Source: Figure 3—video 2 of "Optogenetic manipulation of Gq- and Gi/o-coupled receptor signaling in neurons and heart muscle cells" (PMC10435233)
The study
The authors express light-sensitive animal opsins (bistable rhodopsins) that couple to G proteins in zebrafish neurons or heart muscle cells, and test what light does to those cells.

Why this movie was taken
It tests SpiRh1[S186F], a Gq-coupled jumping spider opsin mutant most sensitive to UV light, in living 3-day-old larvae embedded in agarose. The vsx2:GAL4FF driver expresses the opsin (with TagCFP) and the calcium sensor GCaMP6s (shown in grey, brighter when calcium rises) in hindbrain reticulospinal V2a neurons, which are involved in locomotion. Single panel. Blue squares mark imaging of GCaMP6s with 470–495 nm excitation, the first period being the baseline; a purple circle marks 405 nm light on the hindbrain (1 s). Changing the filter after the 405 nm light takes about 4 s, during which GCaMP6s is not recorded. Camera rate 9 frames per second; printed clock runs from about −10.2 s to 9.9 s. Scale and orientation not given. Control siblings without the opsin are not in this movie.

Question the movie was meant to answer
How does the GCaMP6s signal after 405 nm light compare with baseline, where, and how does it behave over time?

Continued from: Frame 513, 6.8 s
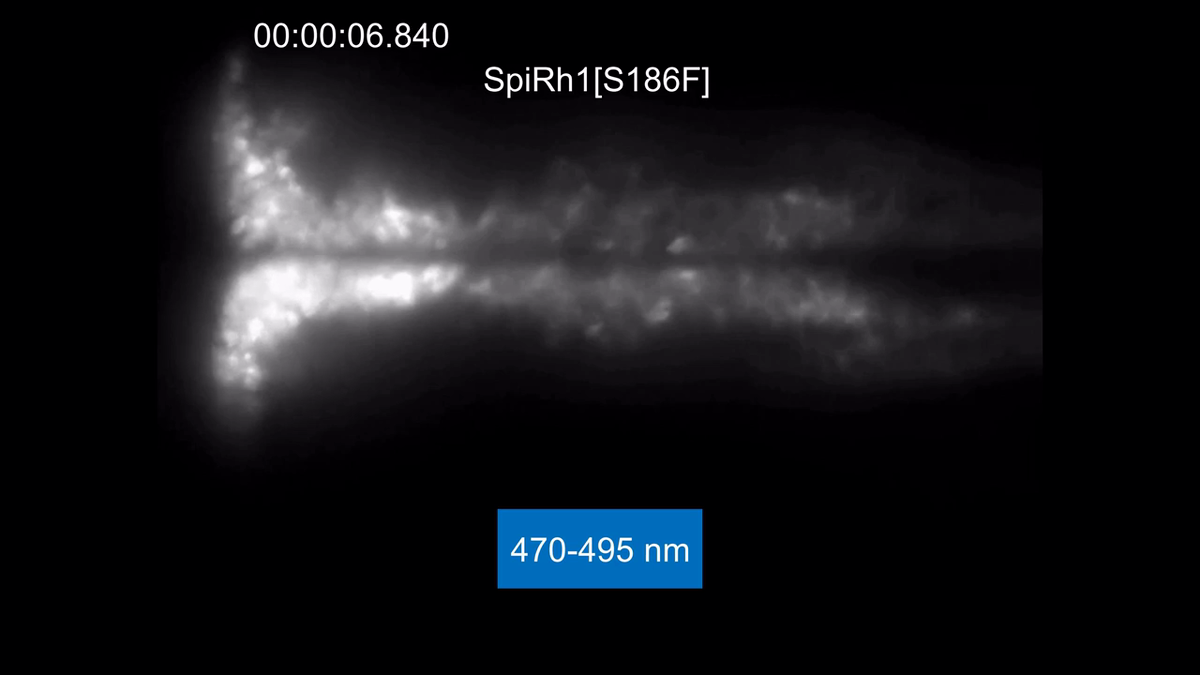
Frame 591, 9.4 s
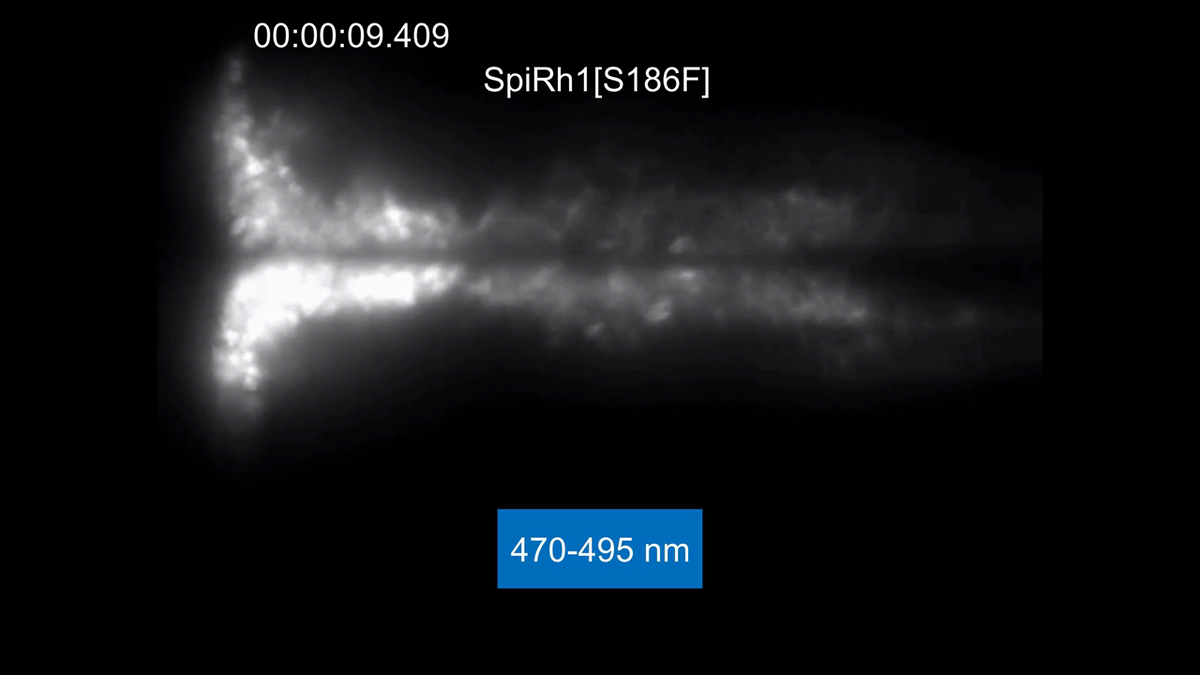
Calcium in the hindbrain V2a neurons probably stays high about 14 s after the 405 nm marker and is still rising on the brighter side. There, GCaMP6s gains about 15% more in the lateral arm, near-maximal signal spreads through the cluster, and the adjoining middle column edges up. The opposite cluster and arm, which are mostly not saturated, change by no more than about 2%, so on that side calcium has levelled off. The sides may differ in opsin or sensor expression, 405 nm dose or depth.

No hindbrain decay is visible after more than 9 s of 470–495 nm light. The photoproduct absorbs maximally near 540 nm [PMC6513861], so this light should reverse it only partly, and reversal has not ended the response. Continuing Gq signalling would explain that, but so would slow calcium clearance or network activity that outlasts the opsin.

The distal patches dim by a further 8% or so and the far columns by about 20%, slowing as a decay approaching its floor would, while every structure stays in place. They still sit somewhat above their baseline brightness, so the caudal response has mostly, but perhaps not wholly, subsided.

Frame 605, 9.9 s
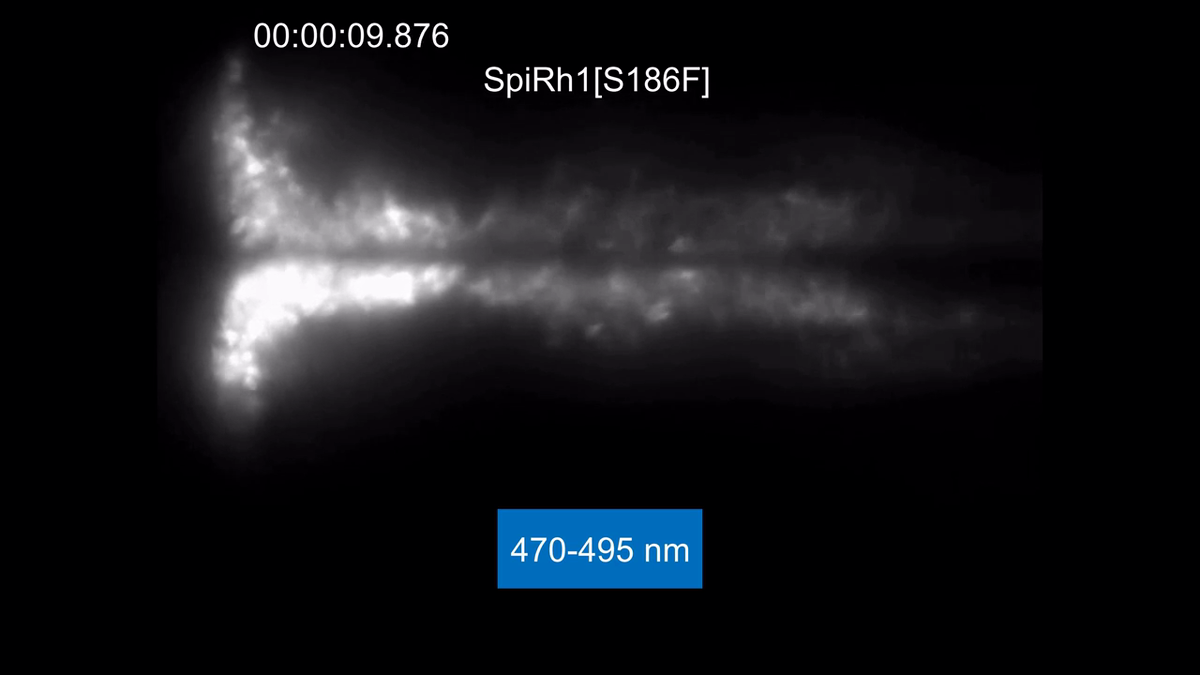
The hindbrain V2a neurons probably hold their calcium high to the end of the recording, with no clear rise or decay over this last half second. GCaMP6s keeps the same pattern in the cluster and lateral arms on both sides. On the brighter side much of the signal is near the display's maximum, so a small further rise could be hidden there. The less saturated opposite side is steady to within about 1%, which supports a plateau there. The distal and far columns fade by a few per cent more, continuing their slow return.

About 14 s after the 405 nm marker, the hindbrain persistence fits stable SpiRh1[S186F] photoproduct still driving Gq, with calcium release or entry roughly matched by pumping, although half a second is too short to test slow decay. The movie ends before the hindbrain recovers, so the duration and shut-off of its response remain unknown. Opsin-free siblings are still needed to attribute the increase to SpiRh1[S186F].

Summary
Hindbrain V2a neurons are known to drive locomotion through descending axons. Here they carry SpiRh1[S186F], which should activate Gq, phospholipase Cβ and IP3 to raise calcium, reported by GCaMP6s. During baseline (about -10.1 to -8.0 s, excluding the under-lit first frame), GCaMP6s fell by 10–20% in the hindbrain cluster and arms and by a few per cent distally. The neurons were then unreadable until 0.0 s. The 405 nm marker was shown from about -4.4 to -3.1 s, and any early response was lost during the filter change.

When imaging resumed, the neurons were already brighter than baseline and the tissue was displaced, swinging back by 0.1 s. The hindbrain rise became visible from about 0.8–1.0 s. Two further probable twitches, near 1.5 and 4.0–4.2 s, came with abrupt GCaMP6s steps along the whole columns, and between them the signal climbed everywhere. After 4.2 s the response split: the distal columns decayed over seconds, while the hindbrain cluster and arms rose further and stayed high to 9.9 s. Continuing Gq signalling from a stable photoproduct plus bursts of V2a activity fits this, but calcium source, opsin state and neuronal firing were not measured.

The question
After 405 nm light, GCaMP6s is above baseline throughout the V2a columns, most in the hindbrain. On the less saturated side, allowing for the display's dark offset, the cluster is about 1.2 times baseline shortly after imaging resumes and about 1.7 times at the end; the brighter side gains more but saturates. The rise there is slow and does not recover within the movie. The distal patches and far columns peak at about 4.3 s, roughly 1.5–1.8 times baseline, then fall most of the way back by 9.9 s.

The fair comparison is the baseline after its first frame. Displayed ratios exaggerate fold changes because a dark level seems to have been subtracted. Onset, any early peak and hindbrain recovery are not recorded, the tissue position and perhaps focus changed during the gap, and one larva without opsin-free siblings cannot establish that SpiRh1[S186F] caused the rise.

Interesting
1. Hindbrain calcium climbs for seconds after the stimulus and holds, while the caudal columns show a transient. Lasting opsin signalling where the 405 nm light was aimed, with brief bursts reaching descending axons or caudal neurons, could explain this; so could slow clearance or recurrent network activity. I am sure of the pattern, unsure of its cause. Longer recordings, opsin-free siblings, phospholipase C inhibition, synaptic blockers and a green pulse to reverse the photoproduct, which absorbs near 540 nm [PMC6513861], would separate these.

2. Tissue jolts and GCaMP6s steps coincide. In the study's SpiRh1 larva the same pairing recurs, and in its SpiRh1[S186F] tail recording movement began about 2.5 s after 405 nm onset, which here would fall inside the dark gap. V2a-driven tail beating is therefore likely, but refocusing during movement could add to the steps, and startle or spontaneous twitches are possible. I am sure of the first displacement and fairly sure of the others. Infrared tail recording during imaging, in opsin-positive and opsin-free siblings, plus paralysed larvae, would test it.

3. The two sides start nearly equal in baseline but diverge after the stimulus: one side nears saturation and keeps rising, the other levels off by about 6 s. Light dose, opsin level, tilt or true differences between V2a groups could be responsible; unequal sensor expression alone could not. TagCFP normalization, unsaturated volumetric imaging and moving the 405 nm spot would test it.

